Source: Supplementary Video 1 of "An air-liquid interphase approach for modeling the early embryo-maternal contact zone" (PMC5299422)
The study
The authors grow primary oviduct epithelial cells from mouse, pig and cow on porous inserts, with medium only below and air above (air-liquid interphase, ALI), and place early embryos on top of the cell layer.

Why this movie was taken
It shows the pig co-culture: an embryo on porcine oviduct epithelial cells (ALI-POEC). Pig zygotes and 2-cell embryos were flushed from sows about 12 h after insemination, washed and put, in groups of 10-30, into the apical fluid on the cells on culture day 26. No embryo culture medium was added. Co-cultures were kept at 38.5 °C in 5% O2 and 5% CO2; pig trials ran for 2 or 7 days. It is a single view in transmitted light, with no fluorescent marker described; no genetic change or drug treatment. The embryo's stage at the start, the frame interval, total duration and scale are not given, and no clock or scale bar is seen in the two frames shown.

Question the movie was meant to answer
What happens over time to a pig embryo kept on this oviduct cell layer?

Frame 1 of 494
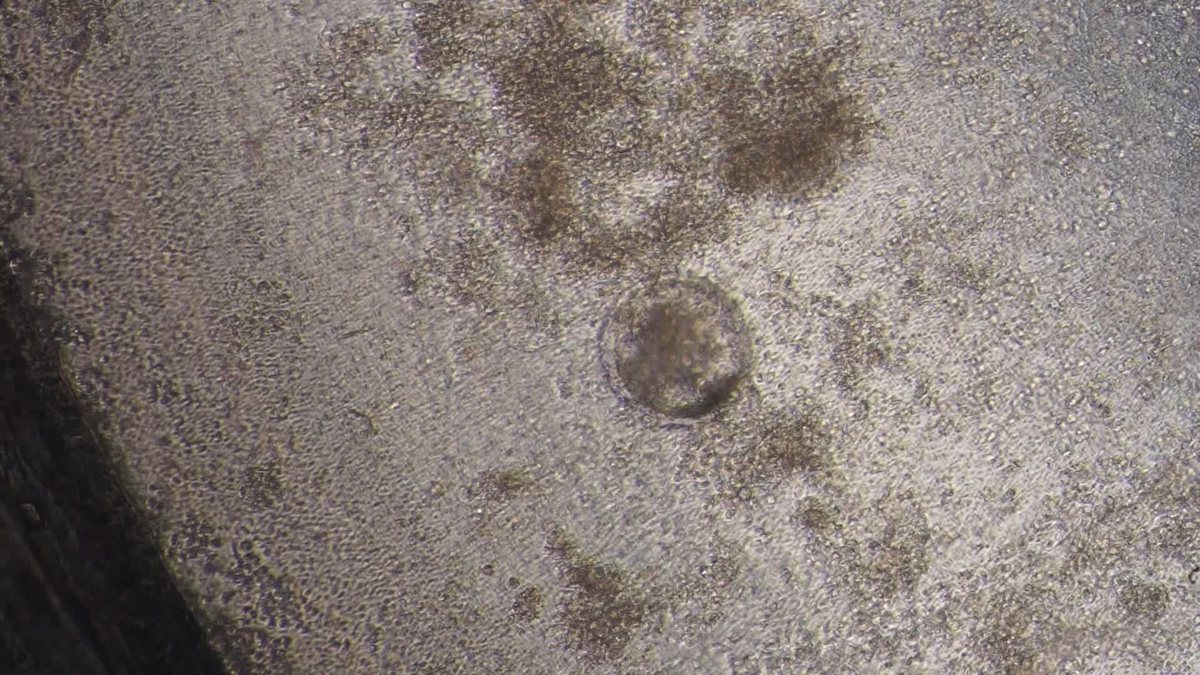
A pig embryo rests on a sheet of oviduct epithelium that stands in for the mother's tube. In the oviduct, secretory cells supply fluid and proteins while ciliated cells stir and move that fluid. Growing the cells with air above and medium only below helps restore their tall, polarised form, so the thin apical film they make can replace embryo culture medium. The experiment asks whether this epithelium alone can support the embryo through cleavage, the switch to its own genome (around the 4-cell stage in pigs), compaction and formation of a blastocyst.

The epithelium covers the insert as a densely packed cobblestone up to its dark rim, with darker, raised patches that are probably piled-up cells, shed cells or secretion. Cilia cannot be resolved.

The embryo is enclosed in an intact zona pellucida, the glycoprotein shell that holds the blastomeres together. Inside, a dark, granular mass sits off-centre beside paler areas and a dark crescent against the shell. Pig embryos are dark because they store much lipid, which also hides cell borders. I cannot count blastomeres, so the stage is open: the paler areas could be space around cleaving cells or an early fluid cavity, and one still frame cannot establish viability.

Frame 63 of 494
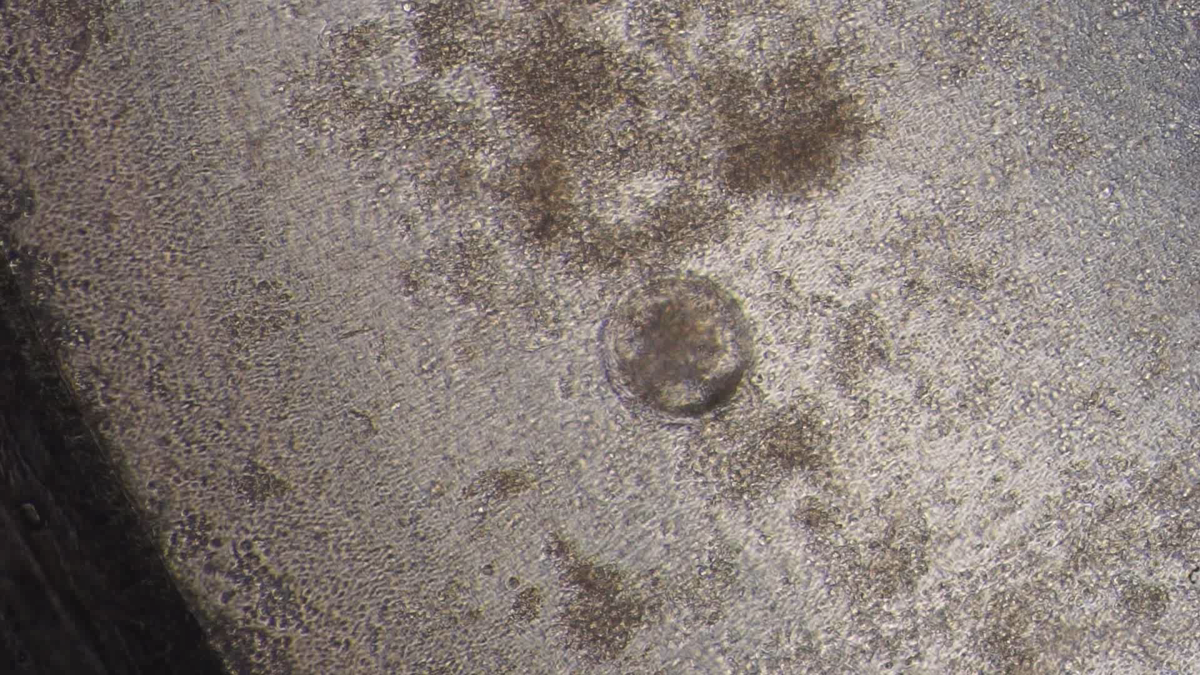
The embryo keeps its place and size on the epithelium while its dark, lipid-rich contents begin a slow drift across the zona, toward the flank that faces the densest raised patch of epithelium. The centre of the dark material moves by only about 2% of the embryo's width, but the flank it leaves becomes a little clearer. The crescent keeps close to its place against the shell. Movement of blastomeres, or of lipid and organelles within them, could do this, as could slow rolling; a small focus change would look similar, so neither stage nor viability is settled. No cleavage, expansion or hatching is seen.

The epithelium is continuous and its large patches hold their shapes, but it is not inert. A small cell clump near the insert's rim turns clockwise in place, by roughly 40 degrees over these frames, and some small granules far from the embryo travel along curved paths. Ciliary currents are a likely cause, though collective crawling of the clump's own cells could also turn it. The embryo is not carried away; the shallow apical film, or sticking of its zona, probably holds it.

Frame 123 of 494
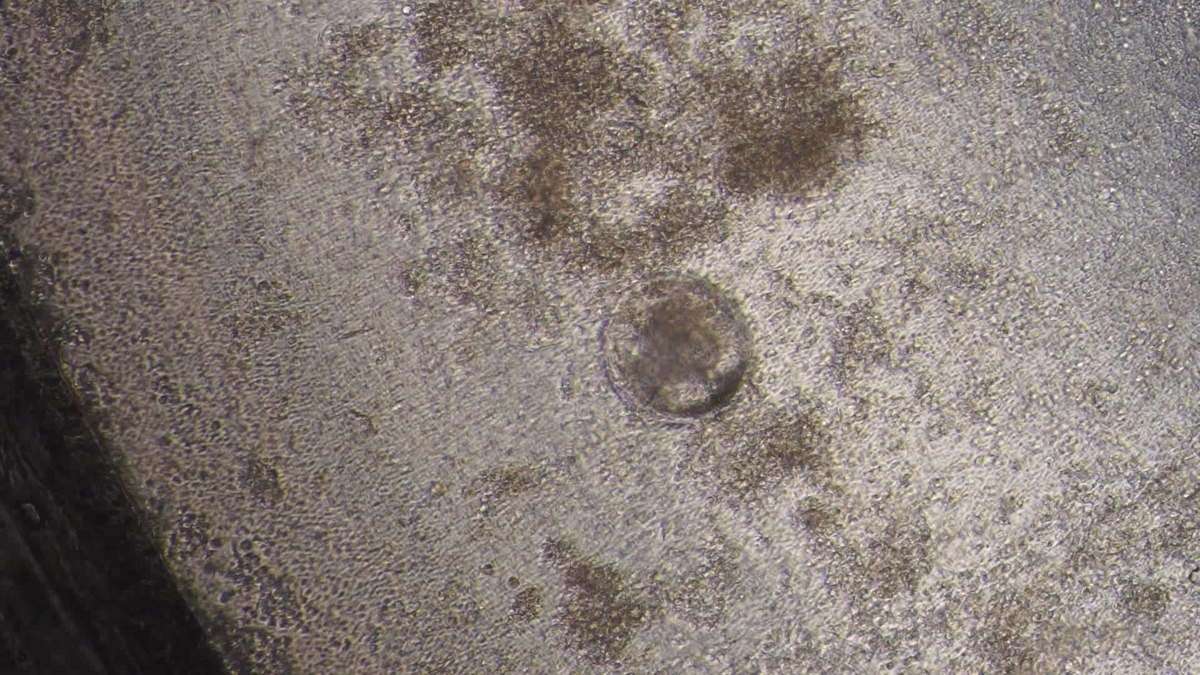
The embryo's dark, lipid-rich contents continue to drift in the same direction inside a zona that has neither grown nor thinned. The mass moves a further 2% or so of the embryo's width toward the densest raised patch, and the pale area beside the crescent becomes brighter and better defined. Because the drift is directed and the nearby epithelium stays sharp, a focus change alone is a less likely cause. From about frame 114 the whole embryo also begins a brief nudge of about 1% of its width, while the epithelium around it stays still.

Blastomeres may be shifting against one another, lipid and organelles may be moving within them, or the embryo may be rolling. An early fluid cavity is possible too, but steady enlargement would be needed to support it. Shrinkage of a failing embryo could open similar gaps, so viability remains unsettled. No cleavage furrow or new cell boundary can be made out.

The epithelium stays continuous, with no visible breakdown around the embryo, and the clump near the rim keeps turning the same way.

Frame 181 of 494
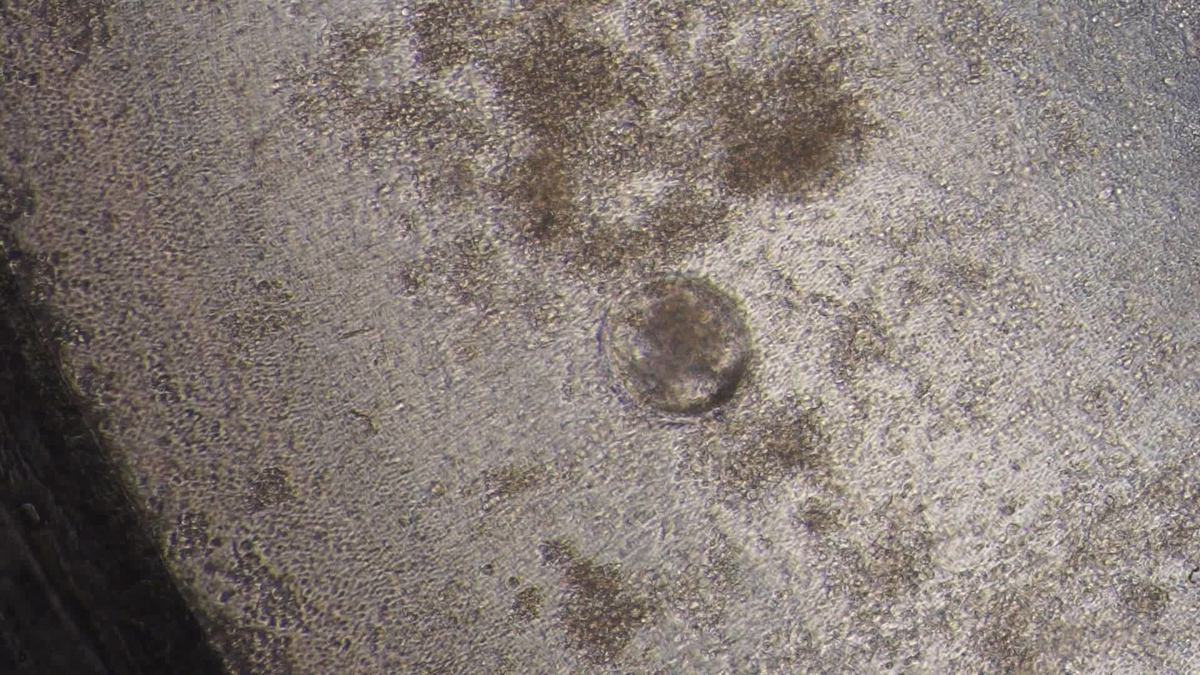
The embryo shifts slightly and then settles, while its contents go on drifting the same way inside an unexpanded zona. The nudge that began near frame 114 runs to about frame 136: the margin moves by about 1% of the embryo's width, and the outer contents swivel counterclockwise by two or three degrees. A passing ciliary current, a change in the apical film or a movement of the embryo itself could have caused it.

The dark, lipid-rich mass crosses close to the embryo's centre. The pale area by the crescent changes little in extent but looks less regular, and gaps on the flank the mass is leaving show more clearly. The crescent itself extends a little further round the margin in the direction of the swivel, so it is probably at least partly embryonic material, not only shading fixed by the light.

Blastomere or lipid movement and slow rolling all remain possible. The pale area gives no strong sign of a filling cavity yet, and fragments can also shift, so viability is unproven. No furrow or new cell boundary is resolved. The epithelium stays continuous and does not carry the embryo away.

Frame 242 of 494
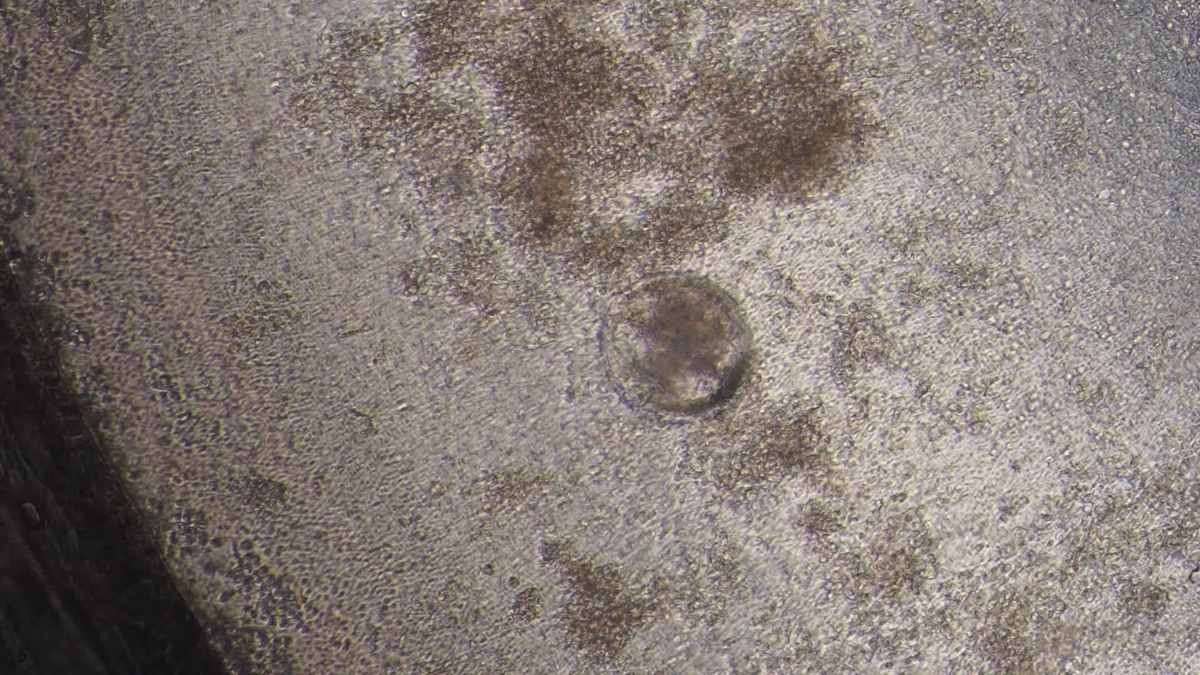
The embryo's contents keep advancing in one direction inside the same unbroken zona. The dark, lipid-rich mass moves on toward the densest raised patch of epithelium, again by about 1 to 2% of the embryo's width. Behind it, the pale area by the crescent and the gaps on the opposite flank both grow clearer. The mass looks more lobed, with a rounder upper part joined to a smaller lower part. The change is gradual, with no abrupt step like a division.

A steady one-way drift suggests either that the embryo is slowly rolling, bringing a clearer side into view, or that its cells or lipid are gathering toward one pole. The lobes could be blastomeres or unequal fragments, since lipid hides any border between them. An early cavity would also push cells to one side, but the zona shows no stretching or thinning, and the total clear area has not grown much. Viability remains unproven.

The surrounding epithelium remains continuous, and the embryo stays in place on it. The clump near the rim still turns clockwise.

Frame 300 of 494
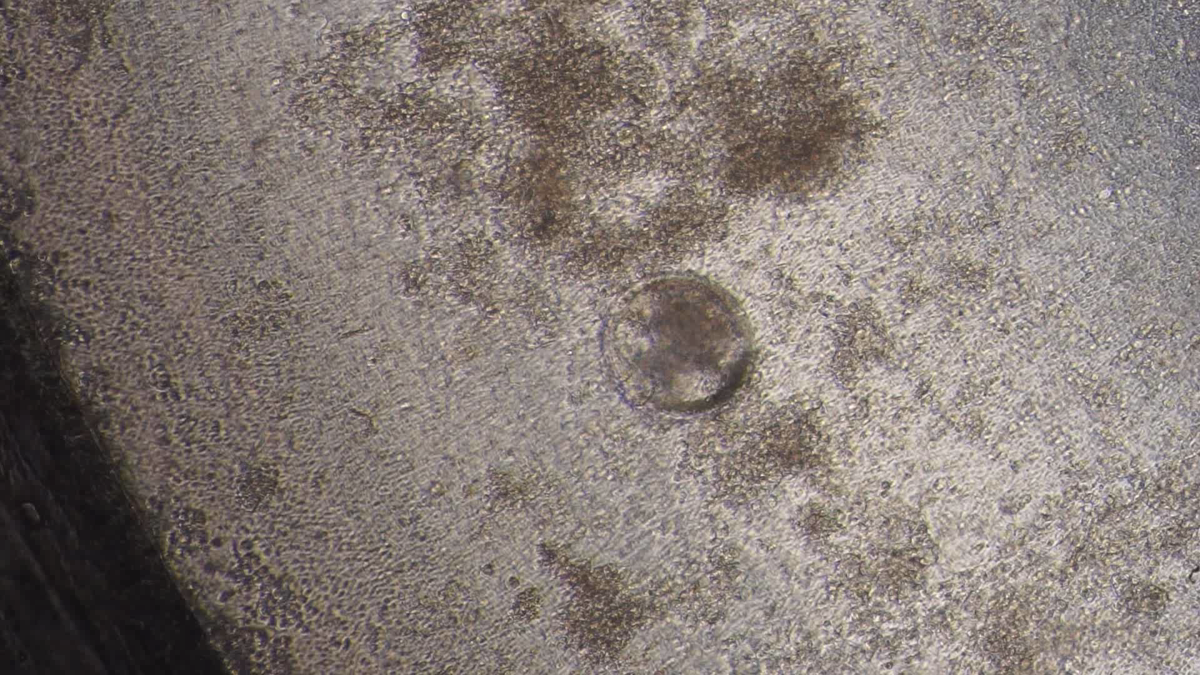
The embryo's contents are still drifting the same way, and the two lobes noted earlier merge into one broader, smoother mass. The dark, lipid-rich material now lies against the flank facing the densest raised patch, while the pale area by the crescent and the gaps on the opposite flank slowly widen. No furrow or sudden division appears.

The lobes were therefore probably not stable, separate cells; the embryo may have turned slightly, or blastomeres may have flattened against each other. Flattening would resemble compaction, in which cadherin-based adhesion hides cell borders, but lipid or a focus shift could blur them too. The clear regions are enlarging gently, which would fit fluid gathering on one side as well as rolling. With the zona neither clearly wider nor thinner, blastocyst formation is possible but not shown.

The epithelium stays continuous, its large raised patches barely change, and the embryo remains in place. Away from it, granules continue to travel along curved paths, so fluid near the surface is probably still being stirred.

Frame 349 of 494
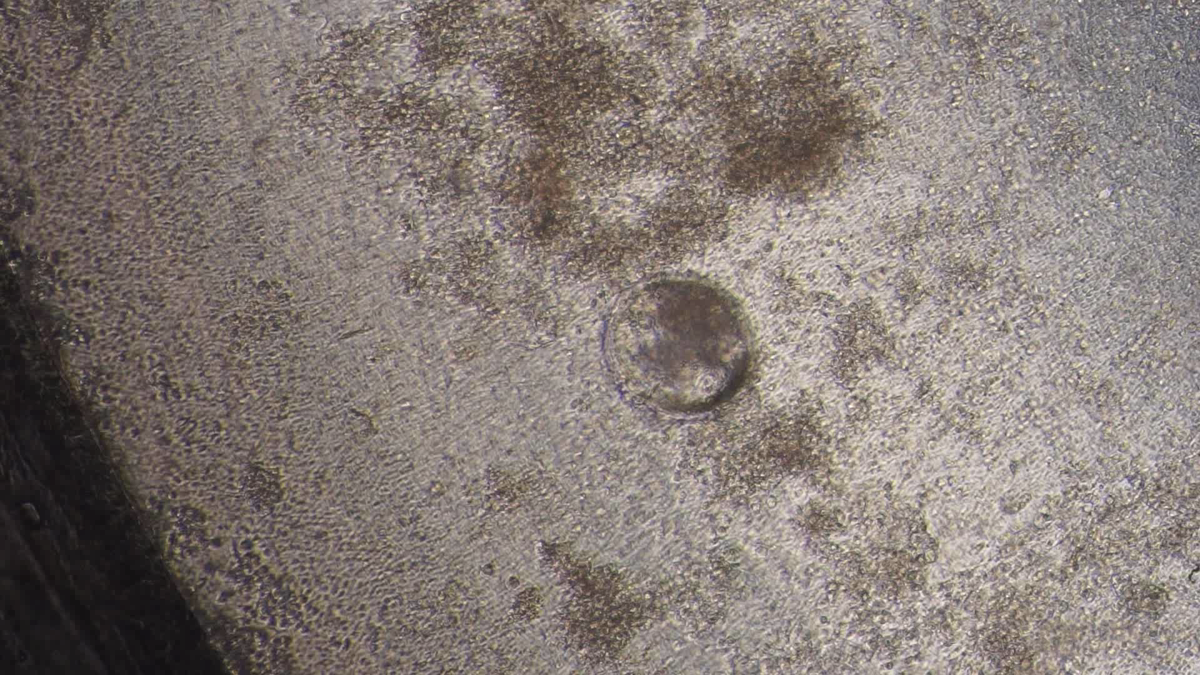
The embryo's contents move faster than at any earlier stage, still in the same direction. The dark, lipid-rich mass shifts by about 3% of the embryo's width and presses against the flank facing the densest raised patch. The region opposite clears quickly, and the pale area by the crescent widens with it. The change is still continuous, with no abrupt division.

Three readings fit. The embryo may be rolling so that its lipid-rich side turns to one edge; its cells or lipid may be gathering at one pole; or fluid may be collecting opposite them, as in an early blastocyst cavity. The steady clearing strengthens the cavity reading somewhat, but the zona has not clearly expanded or thinned, and no thin outer cell layer is resolved.

A small, ring-like body becomes distinct within the pale area and persists to the end of the interval. It could be a polar body, a cell fragment, a vesicle, or an epithelial cell seen through the clear region; it is too small and isolated to count as evidence of cleavage. The epithelium stays continuous, and the clump near the rim keeps turning in place.

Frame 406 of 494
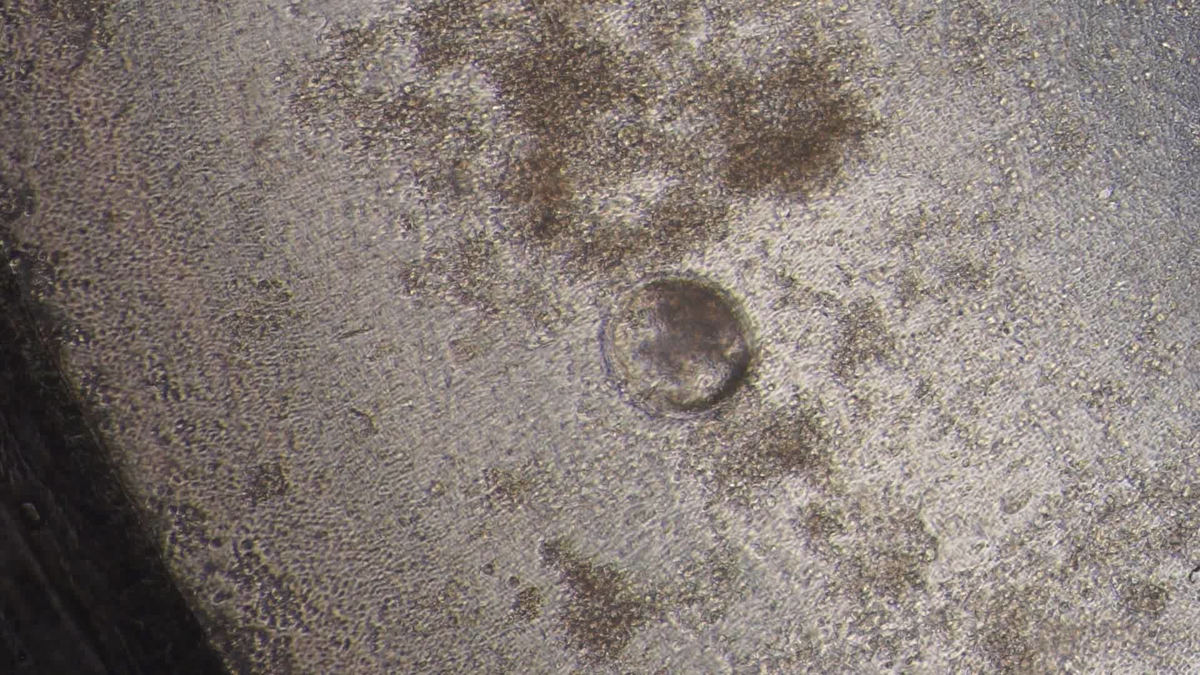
The embryo's contents go on drifting the same way, more slowly, inside a zona that has not clearly grown or thinned. The dark, lipid-rich mass stays packed against the flank facing the densest raised patch, and the clear region on the other side keeps widening. No furrow forms.

The ring-like body becomes fainter but can still be made out, in the same place, although the mass beside it has moved. It is therefore not simply being carried with the lipid. An epithelial cell seen through the clear region, or a body held at the zona, becomes a better fit; a polar body or fragment lying free beneath the shell remains possible.

Continued one-way clearing would fit fluid gathering beside a cluster of cells, but slow rolling or lipid settling toward one pole would look much the same. The crescent has also crept further round the margin toward the mass, which suggests that the embryo's contents are turning or shifting as a whole. Neither blastocyst formation nor viability is established. The epithelium stays continuous, its large patches barely change, and the embryo keeps its place.

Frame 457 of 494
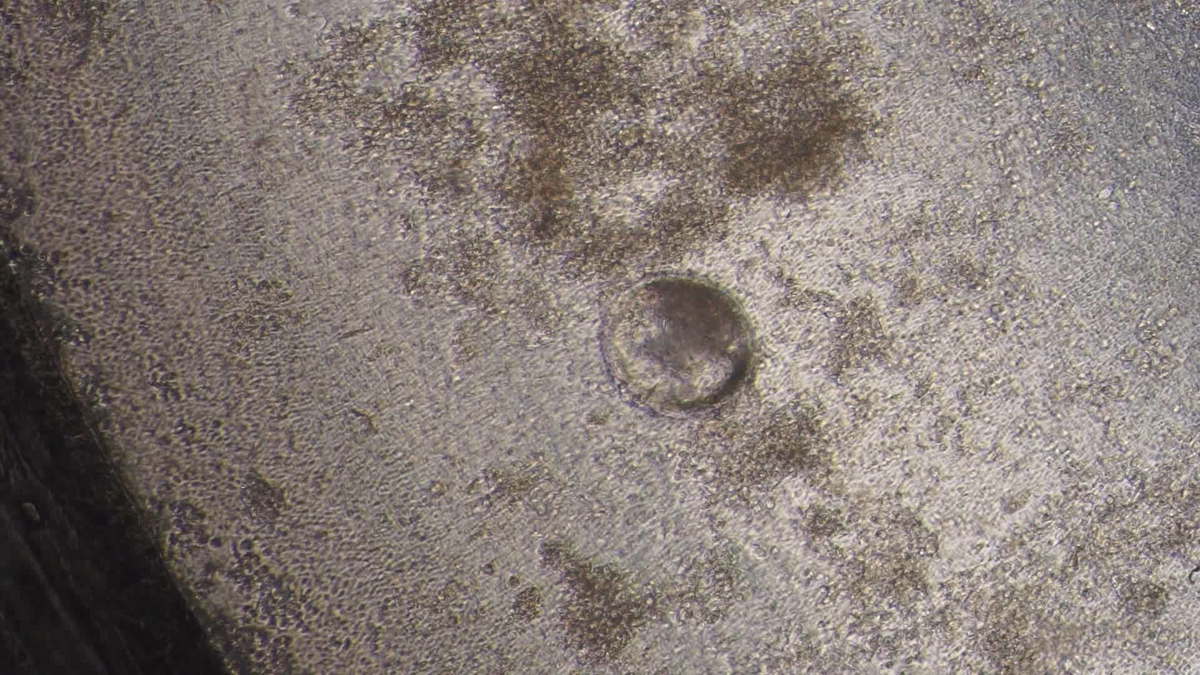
The embryo's lipid-rich contents are nearly settled against one flank, and their drift has slowed to about 1% of the embryo's width over this interval. The dark mass looks smoother and more even, and the clear region opposite is wider and more sharply bounded, with small, grainy structures in it. The ring-like body loses its outline among them.

A smoother mass could suggest compaction, or cells gathered at one pole, but no cell borders are visible to show blastomeres sealing together. The grainy structures could be fragments, vesicles, thin outer cells or epithelium seen through the clear region. The clear side has been growing in one direction without collapsing, so an early cavity deserves weight, yet without clear zona expansion or thinning it cannot be told apart from slow rolling or lipid moving to one side. Cleavage is not seen.

The epithelium stays continuous. Small granules and clumps on it keep moving, and the clump near the rim still turns clockwise, while the larger patches persist and the embryo is not carried away.

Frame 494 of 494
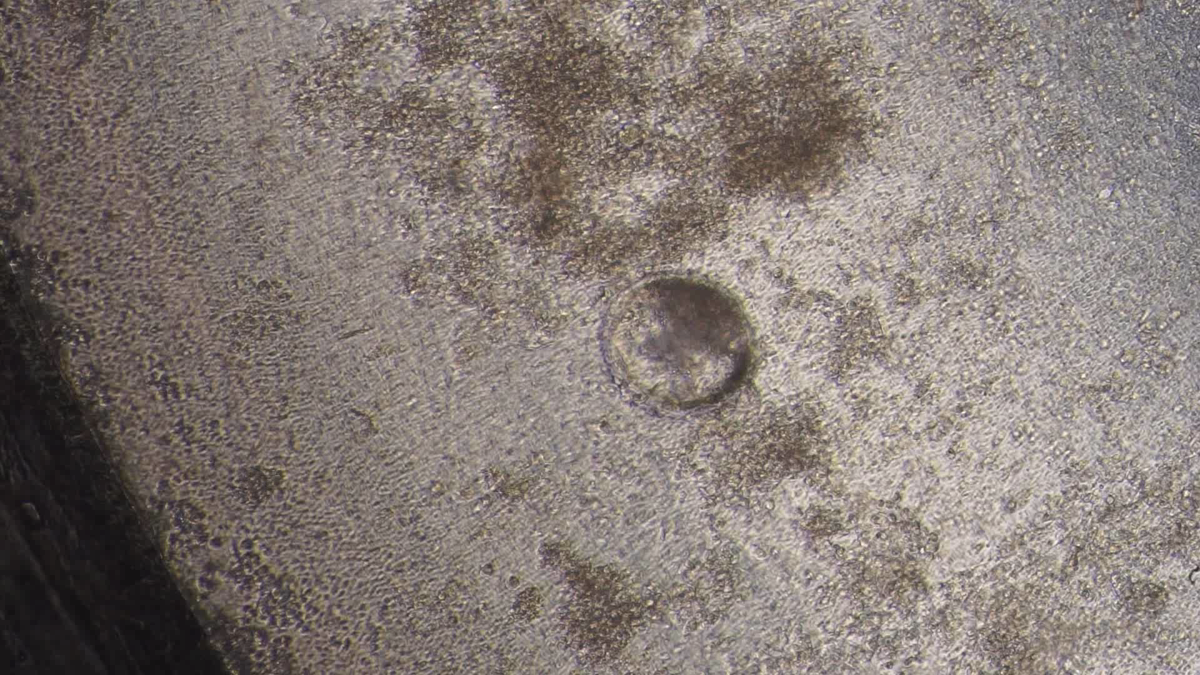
The embryo's contents almost stop moving, leaving the dark, lipid-rich mass against the flank facing the densest raised patch and a broad, mottled clear region opposite. This is not the arrangement it began with: the mass has crossed the embryo in one direction, by about 15% of its width, without returning. The zona is unbroken, with no hatching and no clear overall expansion.

The crescent has crept about 25 to 30 degrees round the margin, so it is not simply shading fixed by oblique light, and it does not single out rolling. Rolling, lipid or blastomeres gathering at one pole, and an early cavity opening opposite them all remain possible. A cavity would mean development, but neither a thin outer cell layer nor zona stretching is visible.

The clump near the rim has made about one full turn during the movie, and granules have followed curved paths, so the cultured surface is active; ciliary beating is probably involved. The embryo nevertheless stays put. The frame interval is unknown, so the absence of a visible division does not show arrest, and the movie does not establish viability.

